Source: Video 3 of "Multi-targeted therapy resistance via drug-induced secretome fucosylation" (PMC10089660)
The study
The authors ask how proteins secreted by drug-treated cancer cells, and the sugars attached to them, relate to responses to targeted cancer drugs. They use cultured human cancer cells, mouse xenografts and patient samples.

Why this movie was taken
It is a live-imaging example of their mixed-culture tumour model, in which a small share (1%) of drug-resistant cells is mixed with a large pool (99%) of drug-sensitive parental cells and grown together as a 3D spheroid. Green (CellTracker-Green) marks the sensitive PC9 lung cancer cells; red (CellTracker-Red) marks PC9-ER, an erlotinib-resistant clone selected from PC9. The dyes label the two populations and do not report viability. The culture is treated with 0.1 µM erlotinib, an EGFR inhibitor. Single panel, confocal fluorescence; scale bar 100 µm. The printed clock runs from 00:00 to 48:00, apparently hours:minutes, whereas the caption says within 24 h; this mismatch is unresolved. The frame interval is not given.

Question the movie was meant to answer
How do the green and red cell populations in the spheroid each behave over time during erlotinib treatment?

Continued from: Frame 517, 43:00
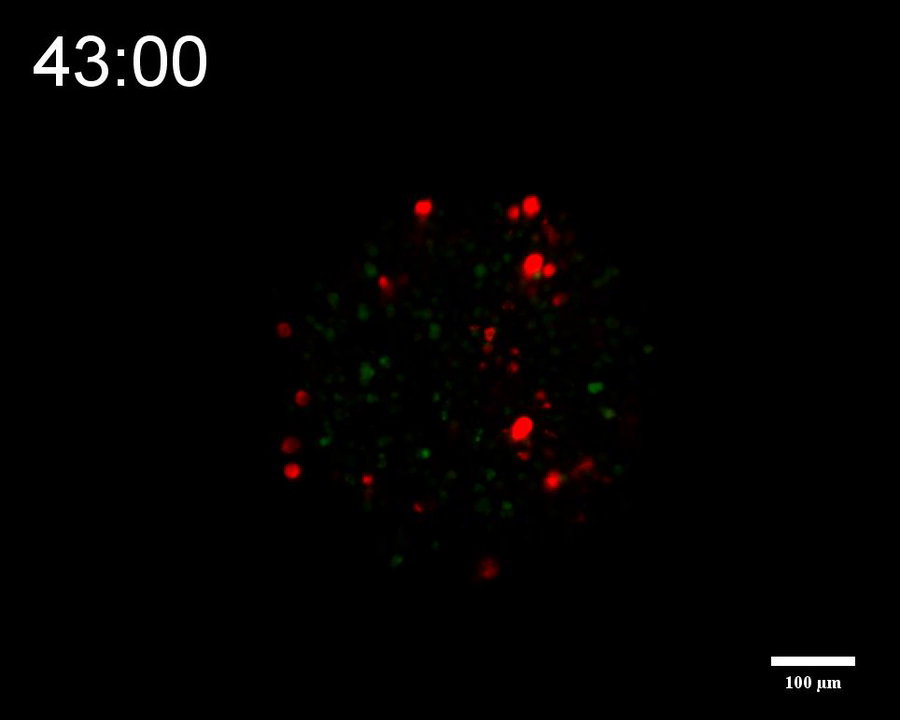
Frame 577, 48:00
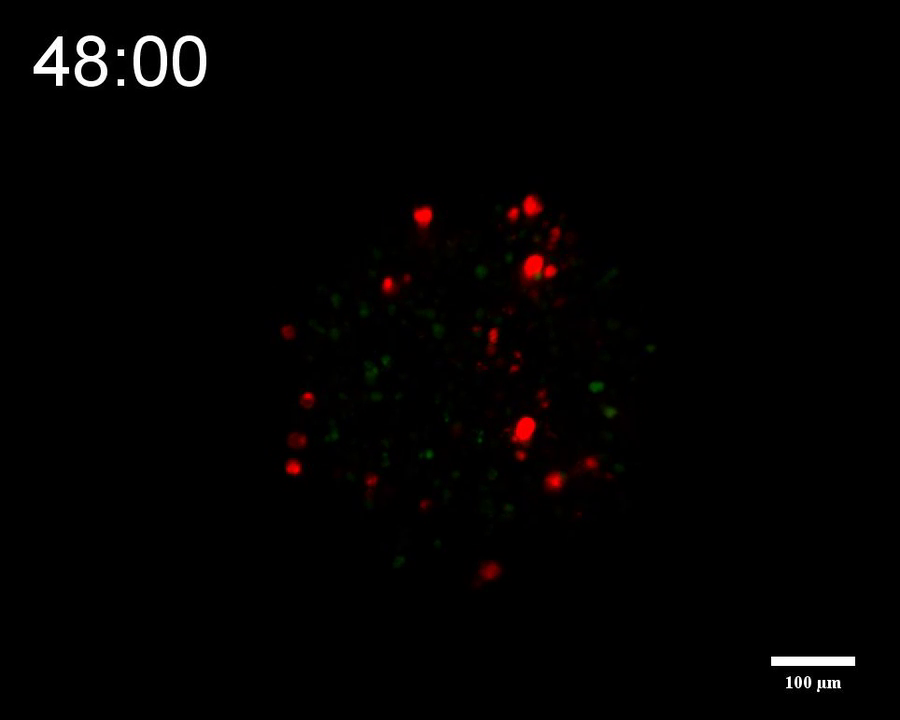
By 48:00 the mixed spheroid has shifted in visible balance because PC9 signal falls to 2–3% of its start while many PC9-ER cells persist, without clear PC9-ER expansion. More PC9 cells fade from view across the interior, though a few near the rim stay distinct. Continued erlotinib-induced death could contribute, but the steady fading seen since the first hour could hide many survivors.

Most of the PC9-ER cells on one side of the rim, and one on the neighbouring side, move about 5–10 µm inward in converging directions, more than the whole spheroid drifts, which favours local compaction over simple drift. Shrinking PC9 cells, with contractile pull from survivors, would probably allow this; the other sides barely move, so the spheroid does not collapse.

The PC9-ER streak near the deep body condenses into a small round body at its outer end while the trail fades, as when a cell retracts its rear. A separate small body beneath the deep one rounds up and brightens. The inner pair's lobe that had almost vanished returns as a small round body by about 46:00, while its partner rounds up and brightens. Cells cannot remake this dye, so the recovery favours movement through the focal plane over leakage. The bilobed rim body keeps its two lobes to about 47:30.

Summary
Two related lung cancer populations share one spheroid, but EGFR inhibition should affect them differently. From other work, PC9 cells depend on mutant EGFR signalling, so an EGFR inhibitor can arrest them and raise pro-apoptotic BIM (PMC2043012); PC9-ER cells survive this block by a mechanism not given here. At 00:00 PC9 cells fill a mass about 440 µm wide. Their signal falls from the first image without a lag: to about 59% by 05:30, a quarter by 19:00, a tenth by 31:00 and 2–3% by 48:00, at similar rates in core and most of the rim. Yet a similar number of PC9 bodies can be resolved until about 25:00, so for the first day the cells mainly lose dye rather than disappear. This suits bleaching and dye loss better than delayed, drug-induced death, which may still occur underneath.

Most large PC9-ER bodies persist. They repeatedly join, separate and change outline, probably through reversible adhesion and cortical contraction. The largest cluster blebs from about 16:30 to 20:00, loses about a third of its area by 22:00, then settles into a smooth body beside a small neighbour. Some PC9-ER bodies fragment or fade, one fades and returns, and none clearly divides. A central body carrying both dyes breaks into specks between 02:00 and 04:00. Late on, several rim cells shift inward while the spheroid keeps much of its extent.

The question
The movie answers partly. PC9 signal declines progressively, as comparison of 00:00, 19:00, 31:00 and 48:00 shows, whereas many PC9-ER cells stay bright and keep reshaping. PC9-ER cells become relatively more prominent, but this is persistence without demonstrated expansion: their summed signal rises by about a third to 14:00 and is back at its starting value by 48:00, and since cells cannot make more dye, the rise must come from focus, rearrangement or clearer tissue above them. The movie cannot separate PC9 death from dye dilution, leakage or bleaching. In the study's companion spheroid of another line, H1993 under gefitinib, the sensitive-cell dye also falls from the first image to about 2% at 48:00 while the resistant-cell dye holds steady, which suggests that much of the contrast reflects the two dyes. CellTracker Green is known to lose signal in other living cells, though over days (PMC6593614). Neither spheroid is untreated, so drug causation and help between populations stay untested. The clock and caption disagree, so the absolute timing is uncertain.

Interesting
1. The largest PC9-ER cluster blebs, loses area, then becomes smooth and persists to 48:00. One cell may recover from near-apoptotic contraction, or survive beside a dying partner whose fragments move inward. Confidence is high in the shape change and low in its cause. Membrane and nuclear labels with a caspase-3/7 reporter, imaged in 3D, would distinguish these.

2. A few PC9 cells near one rim remain distinct at 48:00; two keep nearly 60% of their 25:00 brightness while the population keeps about 15%. They could be drug-tolerant persisters, cells that retain dye better, cells that divided less, or cells moving into focus. Confidence in tolerance is low. Stable nuclear fluorescent proteins, a viability dye and regrowth after washout would test it.

3. The spheroid largely keeps its extent as PC9 signal disappears, while PC9-ER cells along one side move about 10–20 µm inward between 31:00 and 48:00; roughly half of this is drift of the whole spheroid, but the two sides also converge by about 14 µm. Dim or dead PC9 cells probably still hold the structure, with local compaction. Confidence is moderate for the movement and low for the mechanism. Whole-spheroid nuclear counts and myosin inhibition could test this.

